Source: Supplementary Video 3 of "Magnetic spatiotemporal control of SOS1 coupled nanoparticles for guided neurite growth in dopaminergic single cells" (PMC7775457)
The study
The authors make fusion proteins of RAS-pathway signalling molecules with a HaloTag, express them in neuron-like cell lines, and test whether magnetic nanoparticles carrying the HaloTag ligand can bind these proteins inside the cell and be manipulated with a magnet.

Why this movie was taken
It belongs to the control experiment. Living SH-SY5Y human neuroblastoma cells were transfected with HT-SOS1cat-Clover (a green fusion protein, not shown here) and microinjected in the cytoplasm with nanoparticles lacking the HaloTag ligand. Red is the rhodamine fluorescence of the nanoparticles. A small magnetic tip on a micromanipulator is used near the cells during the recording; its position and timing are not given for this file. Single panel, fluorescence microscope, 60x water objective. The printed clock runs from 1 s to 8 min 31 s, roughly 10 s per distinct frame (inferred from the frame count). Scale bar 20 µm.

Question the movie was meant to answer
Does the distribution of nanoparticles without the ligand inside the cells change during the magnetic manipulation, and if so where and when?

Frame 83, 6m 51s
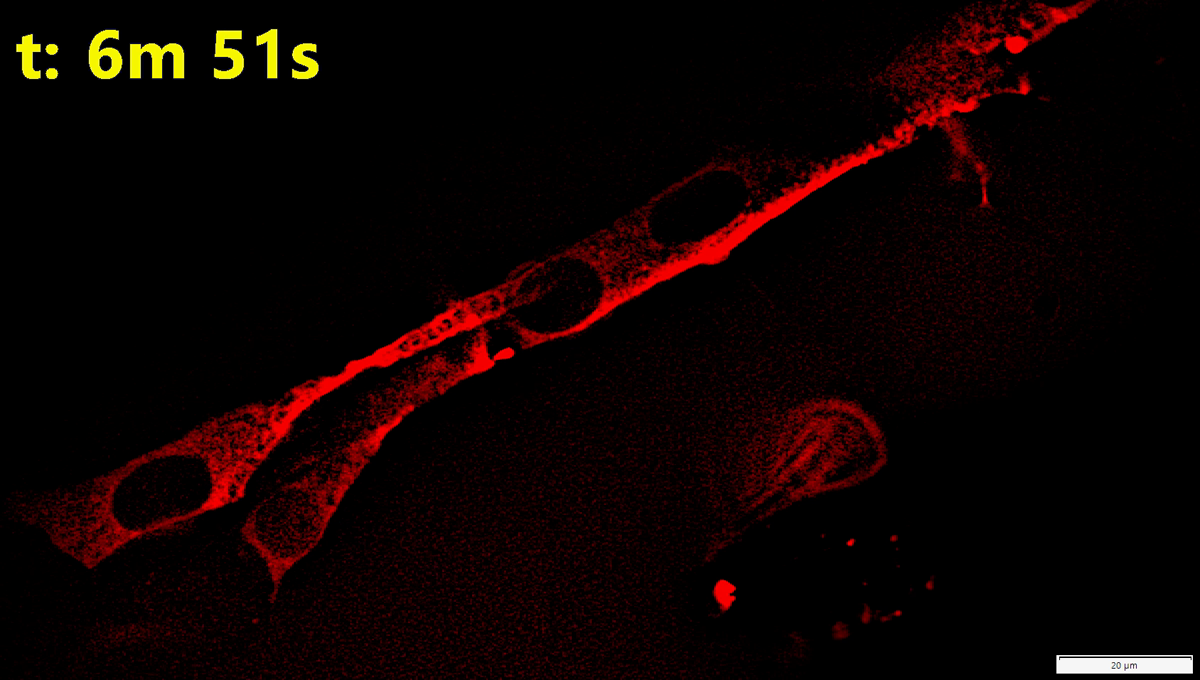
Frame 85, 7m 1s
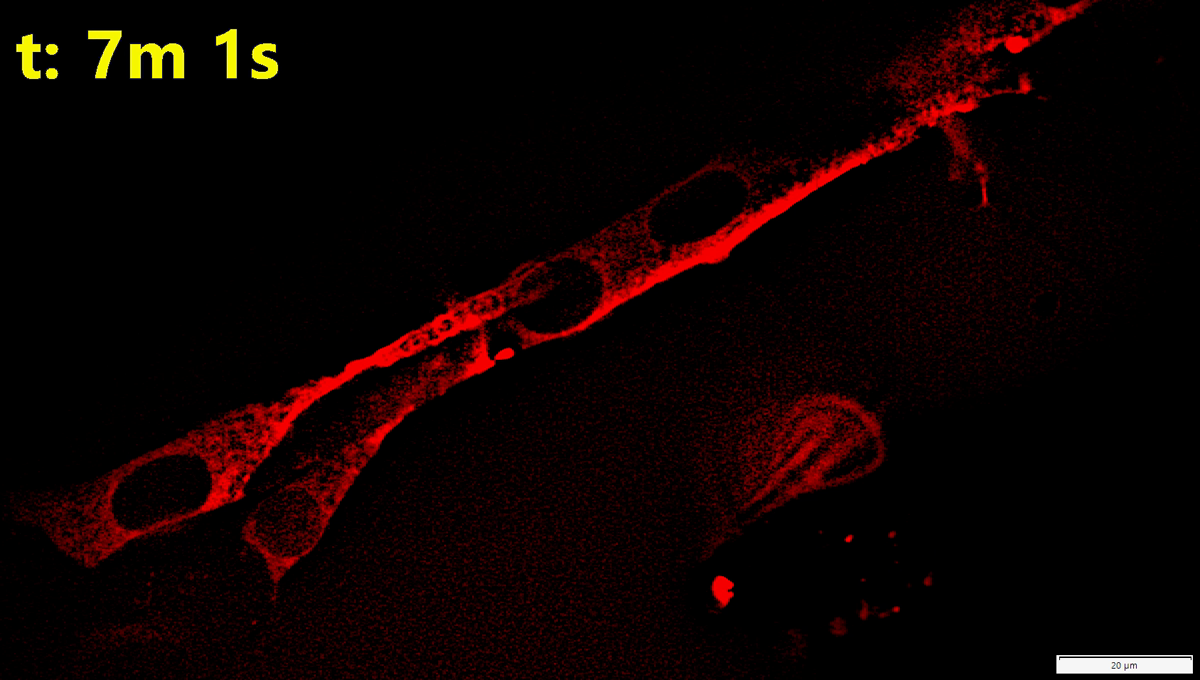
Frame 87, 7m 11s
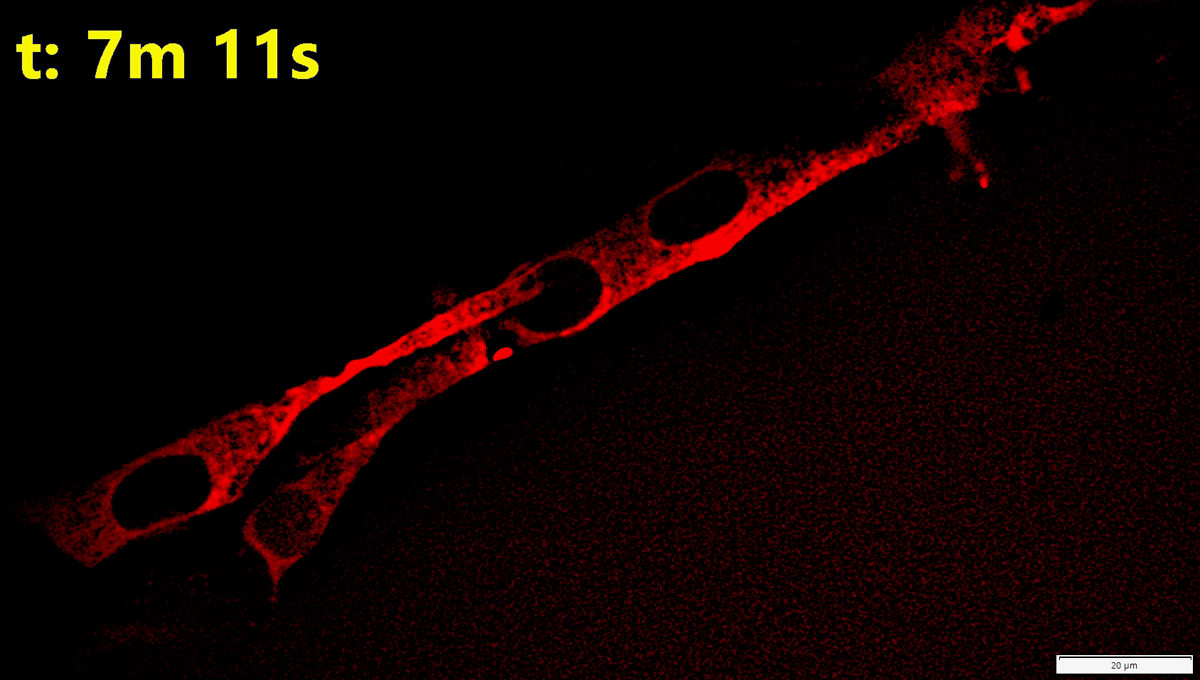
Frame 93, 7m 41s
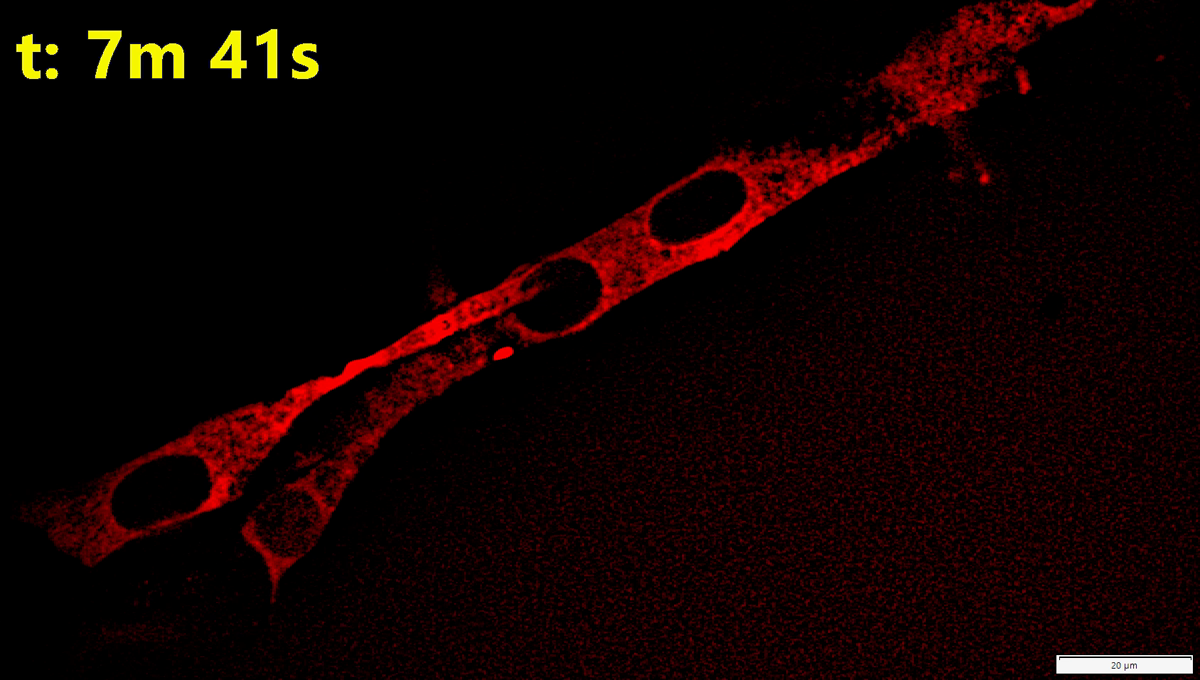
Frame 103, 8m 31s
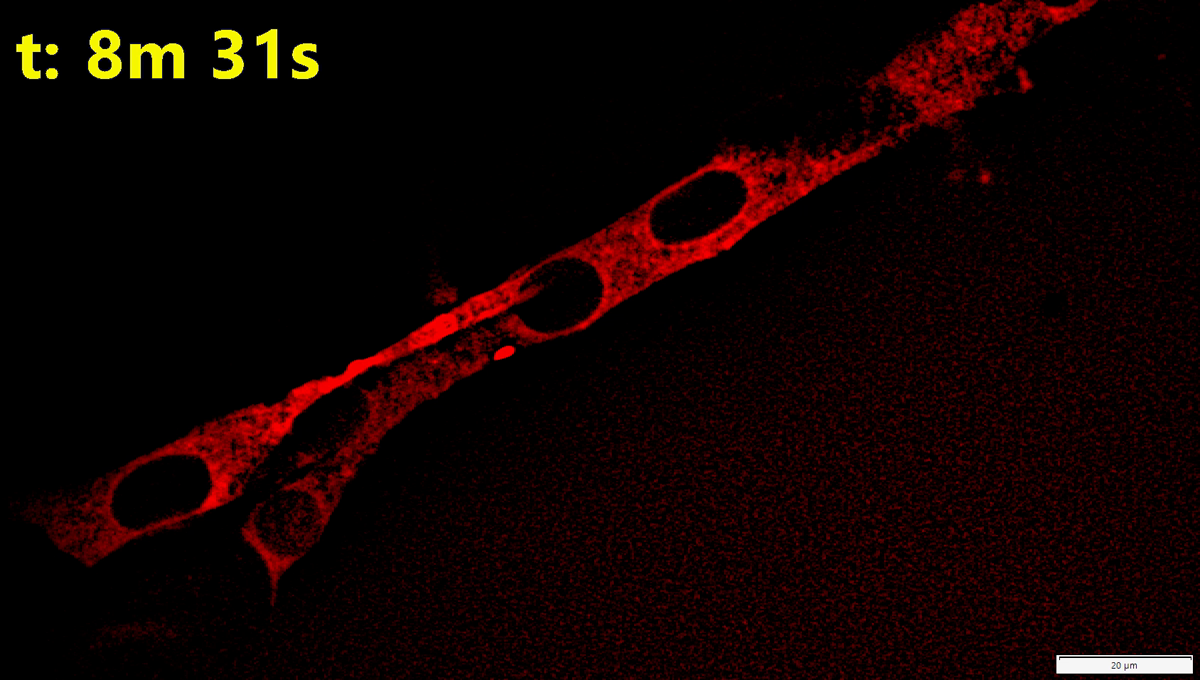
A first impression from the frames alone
The left cell's process advances over its neighbour's nucleus and does not draw back after the tip leaves. Seen: from about 6 min 1 s a particle-filled tongue passes the junction and reaches several micrometres over the neighbouring nucleus by 7 min 11 s. It is still there at 8 min 31 s, while particles in the upper cells have largely spread back. Inference: either packed particles pushed out a real extension, which then stabilised, or they entered a thin existing process and became confined. Magnetic stretching of neurites is known from other work, but a cytosolic particle plug pushing its own protrusion, in a cell with almost no SOS1cat fusion, would be a mechanical effect unrelated to RAS signalling and an important confound for the main experiment.

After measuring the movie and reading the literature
Magnetic particles enter a cell process and stay
In one cell, magnetic particles appeared in a thin strip over the neighbouring cell's nucleus while a magnet was near and mostly stayed for 80 seconds after it left; whether the cell's process itself grew cannot be told, and the paper already reports that particles stayed in this neurite.

What decides the question cannot be tested here: nothing labels the left cell's membrane or cytosol apart from the particles, and this is one process in one recording.

The observation itself holds. A particle-filled tongue continues the left cell's strip past the junction and appears over the nearest nucleus. Its mean signal rises from almost nothing to 58 at frame 87 and is 49 at frame 103, while another part of the same nucleus darkens. It reaches 3 to 6 µm past the rim depending on threshold. After the magnet leaves it loses about 17%, the far end fades at once, and the strip feeding it keeps brightening. Whole-field focus is steady in the Clover channel.

Did the process grow, or did particles fill one already there? The brightening shows no outward delay along the tongue; synthetic fronts taking 20 s or more would have been seen. The tongue runs obliquely to the inferred pull. In Videos 5 and 7 a neurite shaft visible in Clover from the start carries little particle signal until the magnet fills it, although its far tip was weak in Clover too. In the main movie black is clipped at frame 1, so a weakly filled process would be invisible. Filling of an existing process, about 65%, is my choice. A local lift of a filled process into the focal plane would look similar.

Two results went against simple readings. The neighbour's Clover margin recedes about half a micrometre beside the strip, which hints at a push, but it begins before the tongue and is larger farther left, so it is not specific. And persistence is not a rule: of four processes measured in two recordings, two keep their particles and two lose them after the magnet leaves. Why this tongue persists is untested.

The core is already in the paper. The Supplementary Fig. 2 legend says particles stayed in their 'manipulated position' in the neurite, and panels k and l show this strip. Left over are the reach over the nucleus and its timing. The same group had filled a neurite magnetically within 50 s, and magnetic endosomes are known to draw out tubes and neurites. The proposed mechanical confound to the main experiment is therefore not established. A membrane label with z-stacks before, during and after the pull would settle it.

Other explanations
1. Real magnet-driven extension or swelling of the process (about 18%). For: no red signal at the start; Clover margin of the neighbour beside the strip recedes 0.54 µm by the end (6 of 8 points valid and receding) against 0.0 at an upper-left edge of the upper cell and 0.1 at the lower edge; bleach-corrected Clover in the outermost band falls to 0.54; an upper red branch forms outside the Clover outline (23-25 to 79). Against: the margin was already receding by frames 41-59 (-0.26 µm), before the tongue; a stretch farther left recedes more (-0.90 µm, 7 of 7 points), so the recession is not specific to the tongue; a nearby Clover spike is also shrinking; no moving front; distal end fades on release.
2. An already filled process moves or tilts into the focal plane (about 12%). For: simultaneous brightening fits this as well; single plane; haze steps with the tip. Against: Clover nucleus area and rim sharpness show no step, which excludes a whole-field focus change but not a local lift of the process.
3. Particles of the nucleus's own cell above its nucleus or in a nuclear fold (about 4%). Against: no Clover tongue; continuous with the left cell's strip.
4. Display scaling or noise (about 1%). Against: control region in the same nucleus darkens as the tongue brightens. Scaling does contribute to the step at frame 87.

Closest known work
Nearest: PMC7775457 (source, opened): the same process in the same event, with particles staying after tip removal. What is left is only the reach of 3-6 µm over the neighbour's nucleus and its near-simultaneous arrival.
PMC6787644 (same group, passages opened): a magnetic tip moves microinjected rhodamine particles into a neurite of an induced neuron within 50 s; no neighbour, no growth claim in the passages read.
PMC7555211 (passages opened): magnetic endosomes, neurite outgrowth and thin poorly adhesive membrane tubes drawn toward micro-magnets over hours; differs in endosomal rather than free particles.
PMC12227070, PMC5962660, PMC8072586, PMC9653228: seen as search abstracts only, not opened; magnetic control of protrusions or neurites.

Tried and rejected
The receding Clover margin as evidence for a push: it also recedes farther left, and earlier. Retention as a general property of processes: 2 of 4 lose particles. Fixed-threshold front length: jumps with contrast at frame 87. Not used: one control edge with no valid values and the red lower edge spoiled by dark gaps; an upper-nucleus area that leaked and a near-nucleus area that merged with the adjacent hole; 6.5-7.5 µm arrival times, which are at noise level; one outlying point at the tongue margin where the trace starts in the dark hole (inferred). Searches found no direct match for a cytosolic particle plug pushing a protrusion.

